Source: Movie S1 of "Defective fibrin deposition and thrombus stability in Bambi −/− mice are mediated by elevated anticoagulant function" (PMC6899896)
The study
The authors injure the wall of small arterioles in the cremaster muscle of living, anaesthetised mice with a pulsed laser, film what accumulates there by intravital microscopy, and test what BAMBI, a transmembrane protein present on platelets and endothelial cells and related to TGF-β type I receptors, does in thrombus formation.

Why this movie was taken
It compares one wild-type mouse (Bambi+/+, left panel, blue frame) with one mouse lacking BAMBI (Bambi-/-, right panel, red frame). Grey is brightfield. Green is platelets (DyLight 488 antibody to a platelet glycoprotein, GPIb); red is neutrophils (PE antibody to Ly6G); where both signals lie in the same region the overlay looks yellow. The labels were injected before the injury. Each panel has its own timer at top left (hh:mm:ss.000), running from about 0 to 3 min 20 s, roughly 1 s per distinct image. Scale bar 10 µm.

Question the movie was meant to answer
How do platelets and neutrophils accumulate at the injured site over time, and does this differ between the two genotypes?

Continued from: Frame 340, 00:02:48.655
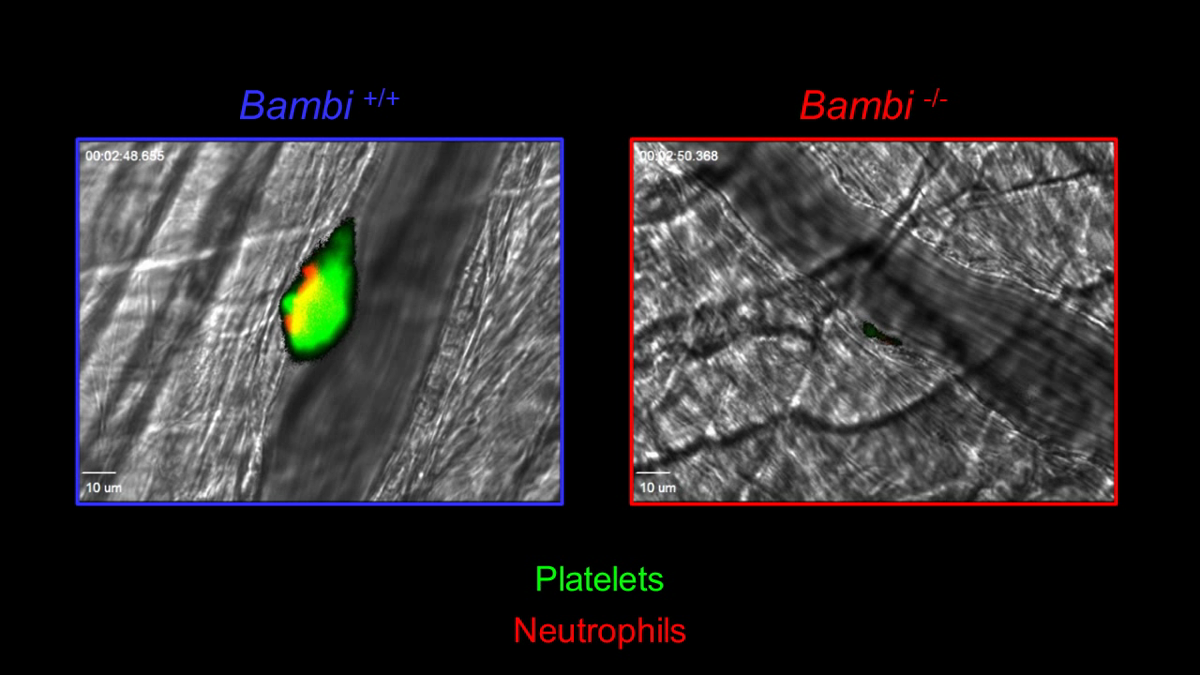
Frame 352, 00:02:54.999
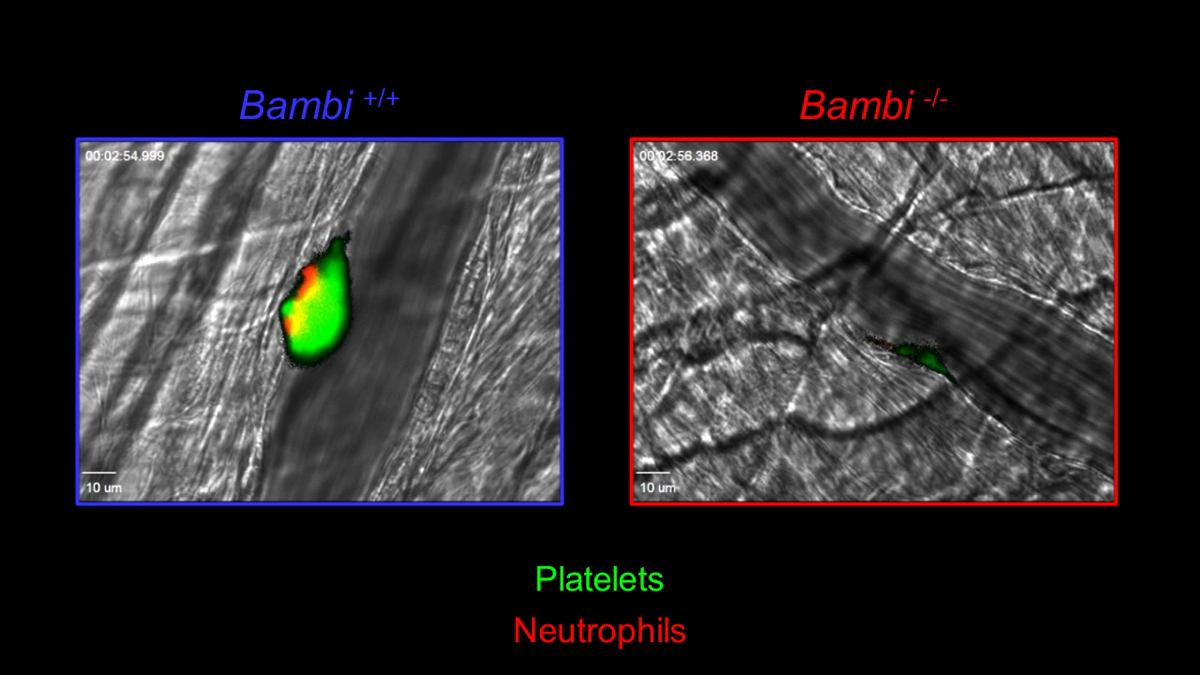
The Bambi-/- wall begins rebuilding within seconds of its latest loss, so it is still adhesive almost three minutes into the recording. The remnant lengthens gradually for about 4 s. Over the next 2 s, platelets spread mainly downstream into a dim deposit about 17 µm long that slightly enters the lumen. New capture, probably supported by residual thrombin and bound ligands, explains this best, though some platelets may have slid along the wall. The small platelet focus at the upstream end disappears, leaving a thin Ly6G trace there. Some neutrophils or fragments therefore probably stay anchored, but the platelets are growing beyond them and little new Ly6G signal joins.

The wild-type thrombus trims its loose tip again. The tip stretches slightly, shortens by roughly 4-5 µm within about 2 s, then thins into a short spur, probably through platelet loss to flow, with contraction as an alternative. Its core stays anchored. Ly6G persists along the wall and becomes more exposed near the tip as platelets thin there, which favours unmasking over new neutrophil arrival.

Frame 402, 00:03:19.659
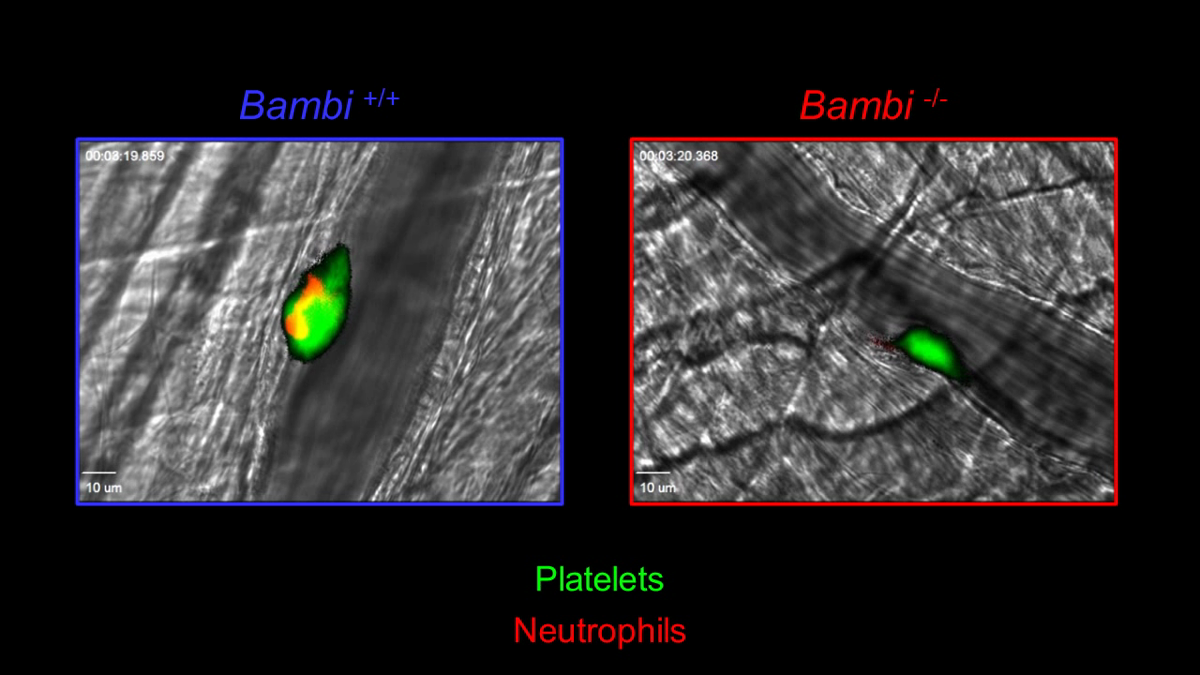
The Bambi-/- injury loses its new deposit and then builds another, showing that capture still outpaces retention. The downstream platelets vanish within 2 s, leaving two small foci at the upstream base that brighten for about 4 s and then dwindle over the next 6 s. A dim bulge appears within 4 s, disperses within 2 s and re-forms slightly downstream. In the last image it is a bright, compact mass about 20 µm long, so its persistence is untested. Residual thrombin and bound ligands probably still recruit platelets. The faint Ly6G trace stays upstream with no visible overlap, so this regrowth does not visibly require neutrophils joining the mass.

The wild-type thrombus stays anchored while its loose tip regrows dim and blunt, but its bright core shrinks by about 40% and the whole by about 15%, so it is still losing platelets or becoming less dense. Ly6G overlap broadens into the core as the exposed Ly6G near the tip diminishes, suggesting neutrophil rearrangement or new platelet cover.

Overall, one anchored but shrinking wild-type thrombus contrasts with repeated Bambi-/- loss and regrowth. This fits a role for BAMBI in retaining platelets, but one injury per genotype cannot establish it.

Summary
Injured arteriolar endothelium becomes adhesive, circulating platelets stick and recruit others, and flow pulls on the growing mass. Thrombus size therefore reflects capture against loss. Thrombin, ADP and fibrin probably drive capture and anchorage, but none is labelled here. No deposit is visible in either vessel at the start.

Wild-type platelets appear between 14.0 and 16.3 s and pack within about 4 s into a compact mass. It stays on the wall to the end but is far from static: its area peaks near 950 µm² at 0:32, falls to about 515 µm² by 1:32, regrows to about 890 µm² by 2:18 and ends near 405 µm². The core and lumen-facing shell shrink and regrow too, while the downstream tip repeatedly thins, sheds and regrows. Ly6G appears faintly on the wall side near 58 s, spreads most widely near 2:12, then partly declines.

Bambi-/- platelets (times on that panel's own timer) appear between 20.4 and 22.4 s, with Ly6G within about 2 s. The aggregate is lost almost whole by 0:34, re-forms, peaks near 645 µm² at 0:58, and is lost partly or wholly several more times, including by 1:00, 1:06 and 2:48. After 1:06, only faint platelet specks come and go for roughly 20 s; later cycles never exceed about a third of the earlier peak. A compact platelet mass appears in the last image, at 3:20. Both vessels stay open.

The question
The movie answers this partly. It clearly shows the time course in these two vessels: wild-type platelets form one persistent, fluctuating thrombus that neutrophil signal joins late, whereas Bambi-/- platelets and Ly6G arrive almost together and repeatedly disappear and return. The clearest difference is retention, since the Bambi-/- wall keeps capturing platelets; its first deposit also covers less than half the wild-type area at the same age. Ly6G peaks earlier and higher in Bambi-/-, near 570 against 380 µm², but ends higher in the wild type, so neither genotype simply has more neutrophils throughout.

Whether BAMBI causes this remains unanswered: there is one injury per genotype, with unmarked laser pulses, unmeasured flow, vessels of different calibre (roughly 45 and 30 µm) and possibly unequal injuries. Departing emboli are inferred mainly from sudden loss. The paper's other movies point the same way: in Movies S2 and S3, untreated wild-type injuries keep a platelet mass to the end while Bambi-/- injuries lose nearly all of theirs. Each is again a single example.

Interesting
First, the thrombi fail differently. The wild type sheds its tip and shrinks gradually around an anchored core, whereas Bambi-/- aggregates often go whole near the wall, suggesting weak anchorage rather than weak platelet-platelet bonds. In other work, shrinkage after rapid growth is usual for non-occlusive thrombi (PMC13004377), so the wild-type regrowth after 1:46 is the unusual part. Weak thrombin or fibrin is a plausible cause of poor anchorage: in Movie S3 a wild-type injury given the thrombin inhibitor hirudin also loses and rebuilds its platelets repeatedly, and in Movie S2 fibrin signal builds under wild-type but not visibly under Bambi-/- platelets. Confidence is moderate for the pattern and low for the cause here. Test with faster imaging, flow measurement, fibrin and P-selectin labels, and bone-marrow chimeras separating platelet from vessel-wall BAMBI.

Second, wild-type Ly6G is strongest on the wall side and first appears as the platelets thin. Neutrophils may wedge beneath platelets, or arrive early and be masked; in other work with this model neutrophils arrive before platelets (PMC4334884). I am fairly sure of the projected position, but not of cell number or route. Confocal volumes with an endothelial marker, an isotype control and single-label controls would tell.

Third, lasting Bambi-/- platelet growth stalls after 1:06, then resumes weakly, and the final mass grows without visible Ly6G overlap. Local thrombin may fluctuate, and neutrophils may not be needed for late regrowth. The stall is clear, though seen once; its explanation is a guess, and the final mass rests on one image. Test with a thrombin sensor, thrombin inhibition and neutrophil depletion across many injuries.

